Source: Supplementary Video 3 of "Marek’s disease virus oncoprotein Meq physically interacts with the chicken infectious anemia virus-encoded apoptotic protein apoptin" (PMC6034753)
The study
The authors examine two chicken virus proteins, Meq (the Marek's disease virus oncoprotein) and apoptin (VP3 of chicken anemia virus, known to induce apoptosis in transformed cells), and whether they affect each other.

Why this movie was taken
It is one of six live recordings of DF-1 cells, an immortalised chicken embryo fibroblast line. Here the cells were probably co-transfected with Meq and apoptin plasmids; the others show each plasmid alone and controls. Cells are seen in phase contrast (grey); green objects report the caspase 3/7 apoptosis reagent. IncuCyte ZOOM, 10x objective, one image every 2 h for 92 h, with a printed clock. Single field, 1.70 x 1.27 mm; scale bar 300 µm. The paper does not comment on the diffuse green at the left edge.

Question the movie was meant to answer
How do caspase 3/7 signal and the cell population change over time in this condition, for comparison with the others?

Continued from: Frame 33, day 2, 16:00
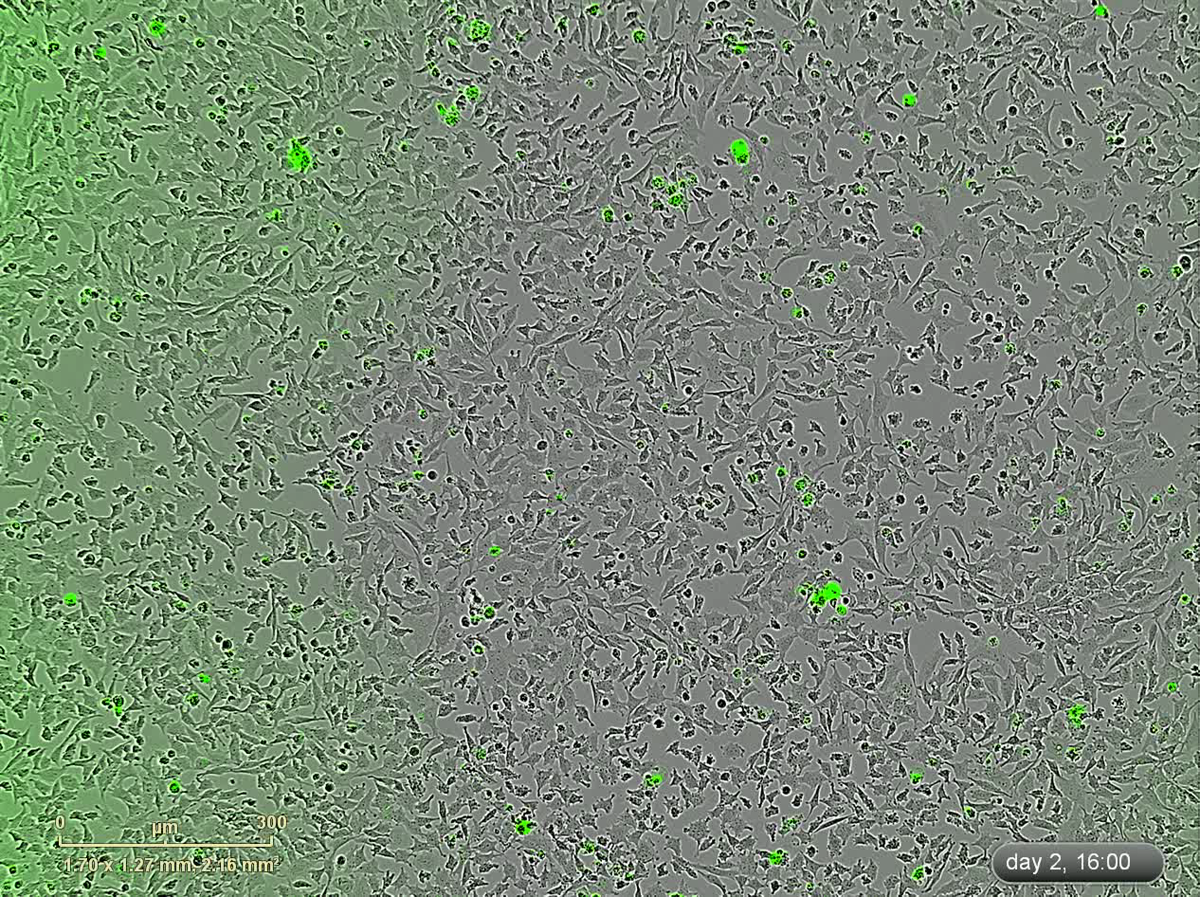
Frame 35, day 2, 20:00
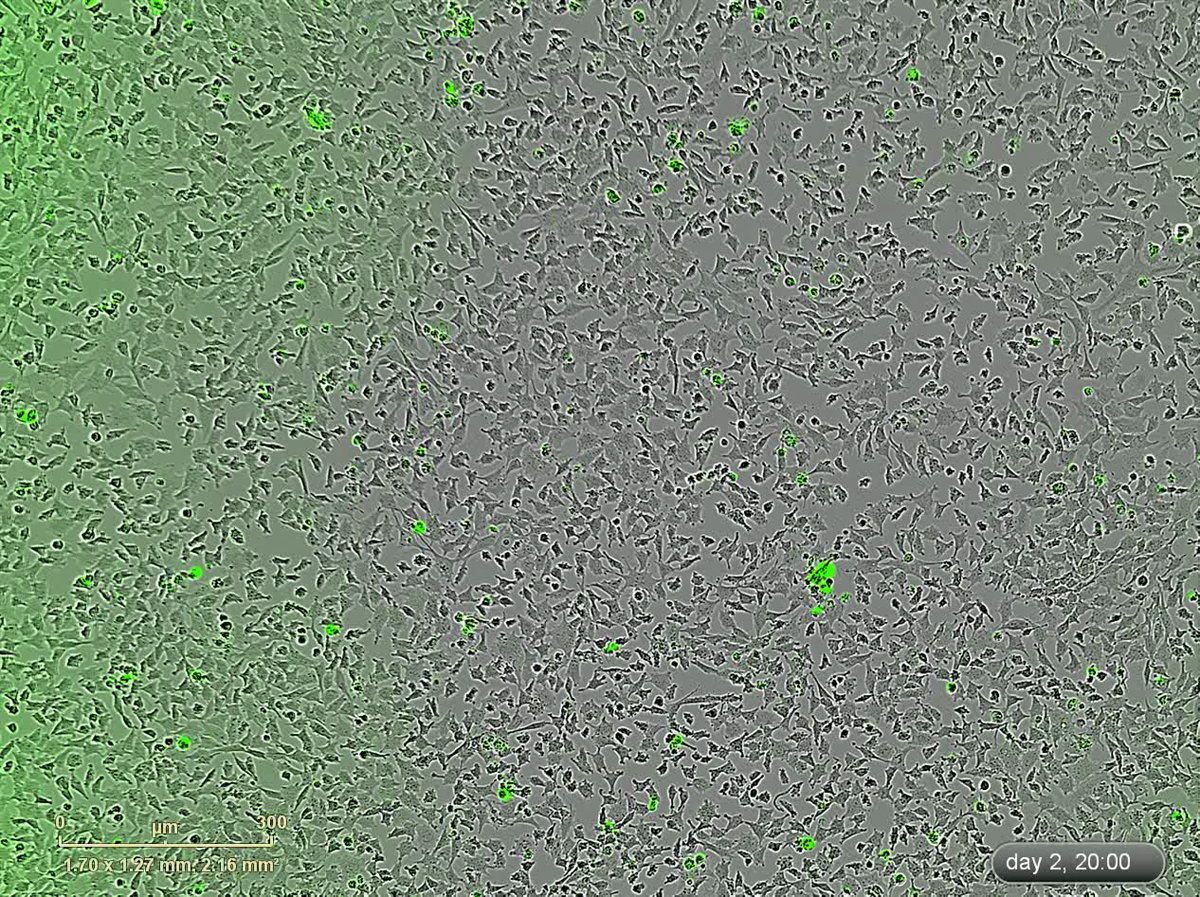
The DF-1 sheet stays contracted and retracts a little further, so the pull-in is sustained rather than a brief disturbance. In the centre, most spindles still aligned at 16:00 are short polygonal or spiky cells by 18:00, and by 20:00 bare slits separate much of the patch. Most remain flat, attached and caspase 3/7-negative, which fits raised contractility or weakened adhesion better than mass apoptosis. The untreated well is compacting in step, so crowding with progressive medium depletion or acidification is much likelier than an effect of the viral proteins.

Apoptosis continues at scattered sites, and the total caspase signal is starting to fall as the sheet retracts. Left of centre, a round cell turns brightly positive by 18:00 and remains so at 20:00; another positive body appears near the left edge by 20:00. The large upper-centre body stays intense at 18:00, then shrinks into smaller lobes, probably by fragmentation, whereas the cluster right of centre persists. Cells and dead bodies share an upward displacement of about 30 µm, so that part is field shift, not migration.

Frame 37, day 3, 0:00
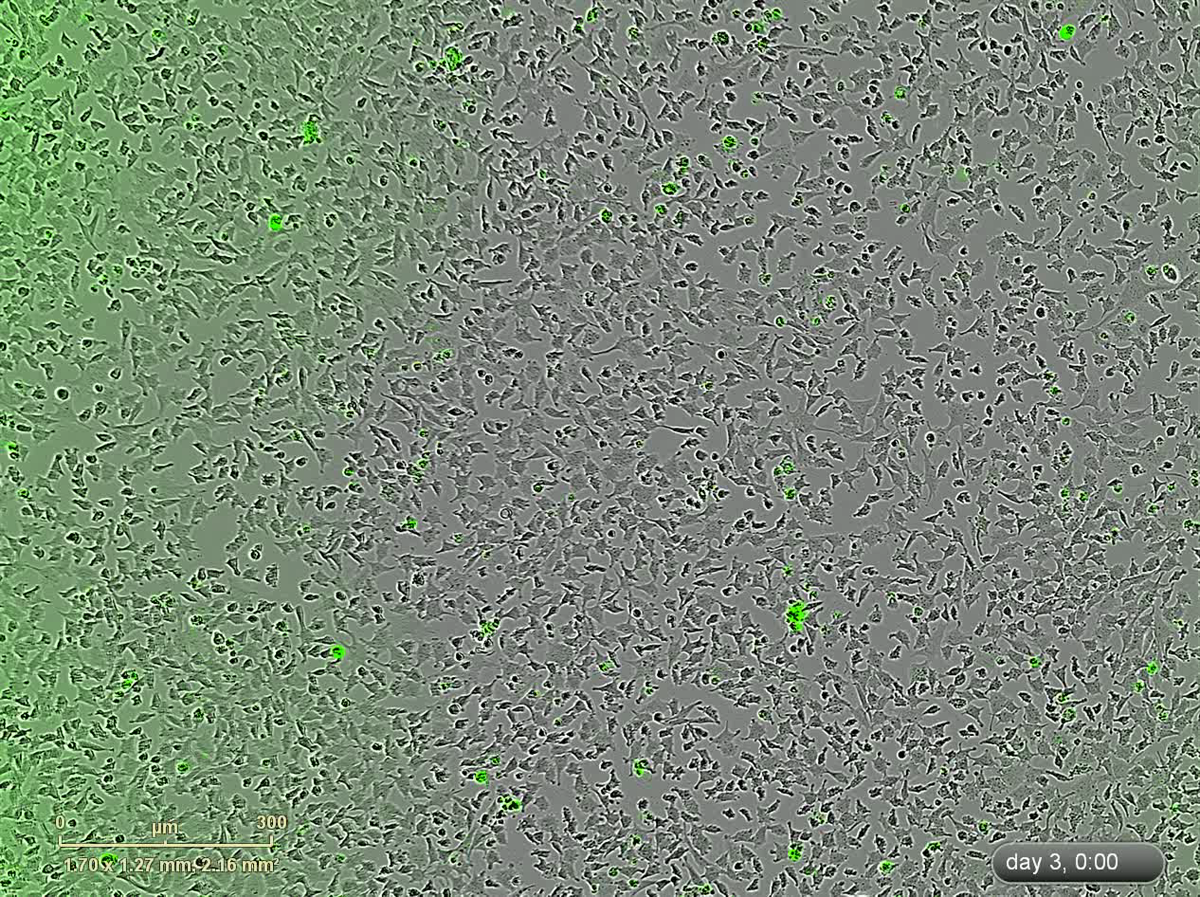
The DF-1 sheet stays contracted, now with little further retraction. In the centre, a few remaining long spindles give way to short polygonal or spiky cells, and more compact, granular ones appear lower down. Yet most cells stay attached and caspase 3/7-negative, and gaps widen only slightly. The untreated well shows the same compact, granular cells at this hour, so a shared stress such as medium depletion explains the shortening without either viral protein.

New deaths continue, but fewer than before: the total caspase signal falls by about a quarter in four hours. In the upper left, a positive cell emerges by 22:00 and brightens by 0:00, while another near the upper right corner becomes intensely positive within the last two hours. Meanwhile, the body near the left edge and one left of centre dim, and such fading now outpaces replacement. The cluster right of centre becomes more compact and moves farther than its neighbours, which suggests loosely attached remains. In the centre, knobbly, almost caspase-negative bodies gather into a beaded mass; debris aggregation or caspase-independent death could explain it.

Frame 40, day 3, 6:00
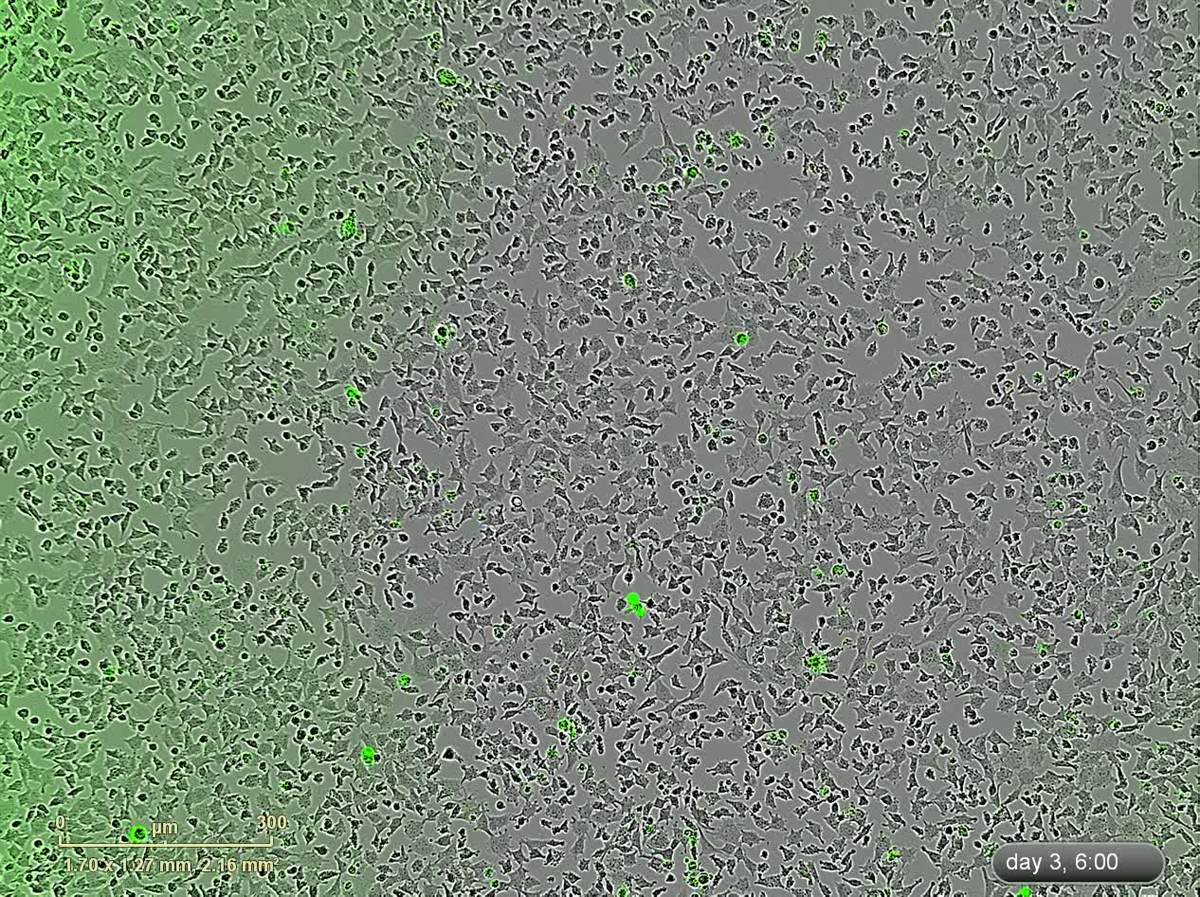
The DF-1 sheet slips a little further into its contracted state over six hours while visible apoptosis declines. Long spindles become rarer, and short, spiky or granular polygonal cells stand more isolated on bare substrate. Yet most remain attached and caspase 3/7-negative, so lost cover still reflects retraction more than visible apoptosis. Because the untreated well does the same, a lasting stress such as medium depletion explains this better than apoptin acting in each cell. Falling numbers of positives could mean that the most vulnerable or strongly transfected cells have already died.

Single deaths continue at different speeds. The intense body in the upper right corner is gone within two hours. A round positive cell in the upper centre stays visible for at least four, and the cluster right of centre persists but shrinks, shifting by about 100 µm, as only loose remains would. Between 4:00 and 6:00, a very bright, smooth body with a smaller lobe appears below the centre without a clear precursor; rapid execution or drift of a loose dead cell would fit.

The central beaded mass disperses, favouring loosely gathered debris. Near the top, a lobed positive body rounds up by 4:00 and then shrinks, repeating the earlier late-stage rounding.

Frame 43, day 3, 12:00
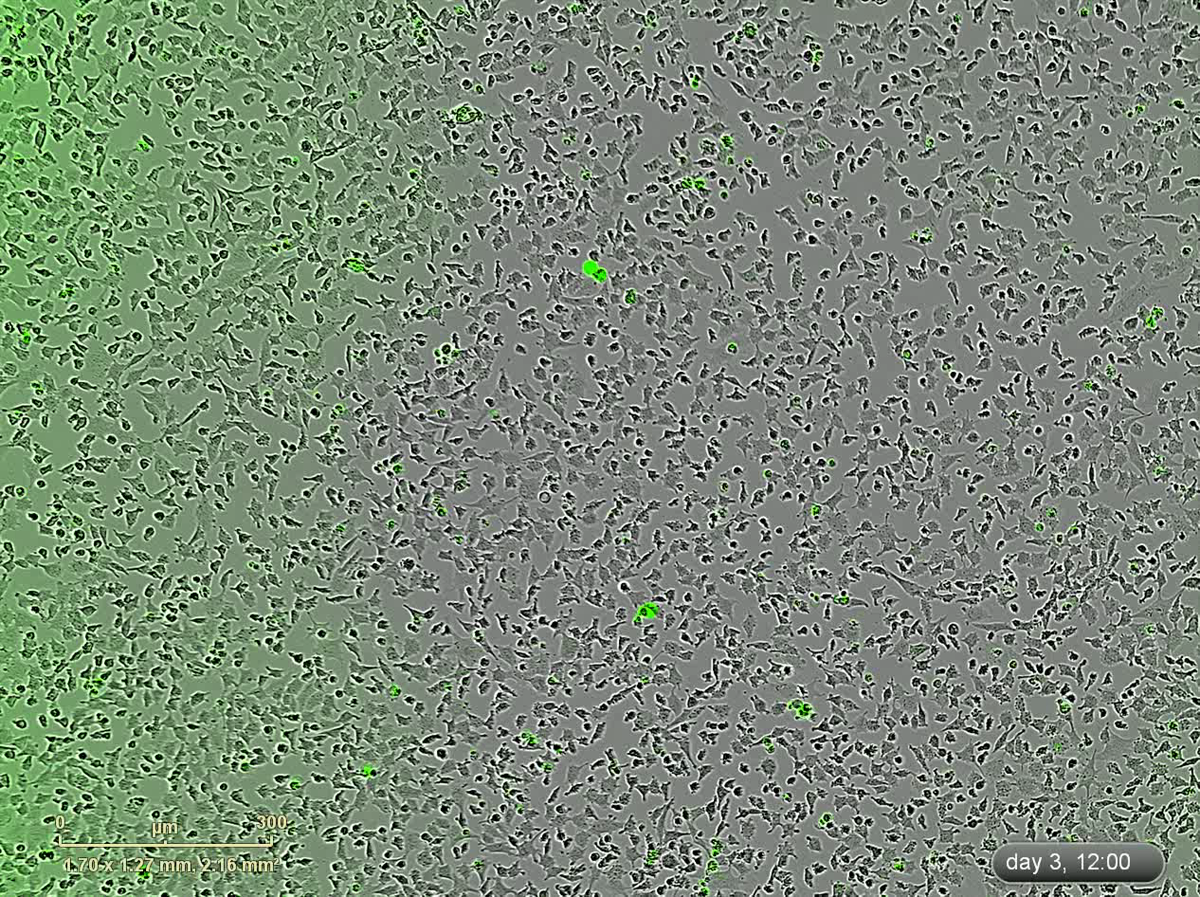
The DF-1 sheet stays contracted for another six hours, and its cells keep rounding gradually while caspase signal holds at a low level. Most cells are short, granular and separated by slits, yet attached and caspase 3/7-negative, and more of them now look dark and rounded. A few slender cells in the centre still change shape, so the stress, probably medium depletion, has not abolished motility. The untreated well rounds in the same way with almost no caspase signal, which further separates this process from the scattered deaths; without a viability dye, though, negative compact cells cannot be called healthy.

Individual deaths run at different speeds. The very bright body below the centre stays compact until 10:00, then becomes ragged by 12:00, consistent with fragmentation. Right of the upper centre, a round positive cell remains bright until 10:00, then shrinks and dims, while a new positive in the upper left is bright only at 8:00. Between 10:00 and 12:00 a smooth, intensely positive pair appears in the upper centre without a clear precursor; rapid execution of neighbours or daughters is possible, but so is drift of loose dead cells. Losses roughly offset new signals.

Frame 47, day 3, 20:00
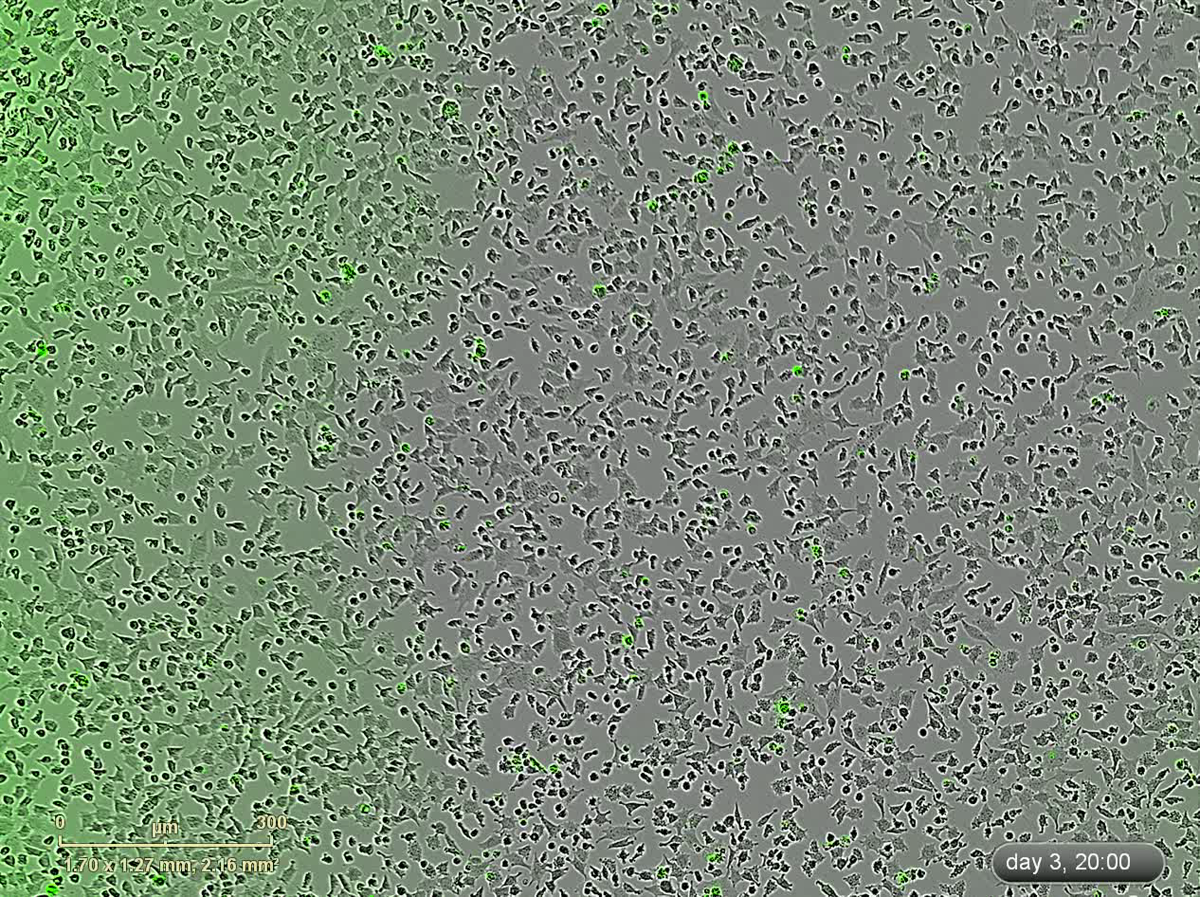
The DF-1 sheet ends the recording still contracted, with most cells attached and caspase 3/7-negative, while individual deaths keep turning over. Its centre looks slightly sparser and more rounded, so stress persists, but a few broad, flat cells remain.

The intensely positive upper-centre pair loses most of its signal between 12:00 and 16:00, leaving a small dim body by 20:00. Below the centre, the bright body that looked ragged at 12:00 is compact again until 16:00, so lasting breakdown or detachment comes later: it shrinks into lobes by 18:00 and small remnants by 20:00. A new bright body near the top, left of centre, is emerging by 14:00, brightens by 16:00 and becomes a dimmer, lobed cluster by 20:00. Few intense bodies remain, but this need not mean fewer deaths, because smaller positives stay scattered throughout.

Over 92 hours, expansion gives way to crowding and sustained compaction, and apoptosis rises, peaks on day 2 and falls. At the end the well that probably received apoptin alone still carries about twice as many nucleus-sized positives among sparser cells. That is consistent with Meq restraining apoptin, but one field per well, without proof of expression, cannot establish it.

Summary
DF-1 fibroblasts attach, crawl and divide, while individual cells that activate caspase-3/7 round up, bleb and fragment. At day 0, 0:00 the population is sparse and many cells are unspread. The first positives appear at day 0, 16:00, but they appear in that same image in the other plasmid wells and both reagent controls, together with a jump in background that the untreated well lacks. This probably marks addition of the reporter, so earlier caspase activity cannot be judged. Cells then spread and multiply; open substrate falls from about 60% of the field to about 2% by day 2, 4:00. Many positives last only hours, so each image samples recent death.

The sheet keeps getting denser through day 2, and cells progressively shorten and compact, gradually at first and obviously by day 2, 14:00–16:00. Rough counts in three small squares rise by about two thirds between day 1, 16:00 and day 2, 16:00. Most cells end small, compact and separated. The untreated well compacts in the same way and earlier, so crowding with medium depletion or acidification is a likelier cause than the viral proteins.

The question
The movie answers the descriptive question well. Nucleus-sized caspase 3/7 objects rise from about 6 at day 0, 16:00 to about 60 at day 1, 14:00, peak near 100 between day 2, 6:00 and 14:00, and fall to about 50 from day 3, 6:00 onward. The population expands, fills the field, then compacts. Counts are uncertain because bodies cluster, fragment and detach, and the background glow may hide weak signals.

Comparison with the other wells, identified by file order, is informative but rests on one field each. Up to about day 1, 4:00 the transfection control has as many positives as this well, so early death is explained by transfection. Near the end (day 3, 18:00) this well has about 53, against 94 with apoptin, 78 with Meq, 43 in the transfection control and 22 in the other reagent control. The apoptin well is also sparser. The direction agrees with the authors' caption, which reports significantly less apoptosis than with apoptin alone from 60 to 92 h. Whether Meq itself restrains apoptin is not shown: expression is unseen and transfection dose may differ.

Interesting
First, field-wide compaction is uncoupled from caspase signal: it grows while positives fall (day 2, 14:00 to day 3, 6:00), and it occurs in the untreated well. Starvation, acidification or crowding are candidates, and the viability of the compact cells is unknown. Refreshing medium at day 2, 4:00 and adding a membrane-impermeant death dye would test this.

Second, at two sites a large, round cell about 30 µm across, with little or no reporter, was followed by a dark, knobbly body, then a bright lobed mass, then a speckled sphere 40–55 µm across (near the top, day 1, 16:00 to day 2, 0:00; upper left, day 2, 4:00 to 12:00). One reading is a large cell that arrests, contracts and only later activates detectable caspase. Death after failed mitosis would fit, and apoptin does this in osteosarcoma cells [PMC7330108], but that is a guess here; gathering debris could mimic it. In the upper left a dark strand intervenes, so continuity is less certain. Sparse nuclear labelling at 5–10 minute intervals would decide.

Third, another knobbly cell preceded a caspase-positive mass near the bottom (day 2, 10:00 to 12:00). Blebbing may precede detectable reporter; confidence is low to moderate. Single-cell tracking with a caspase FRET sensor and tagged apoptin would test it.

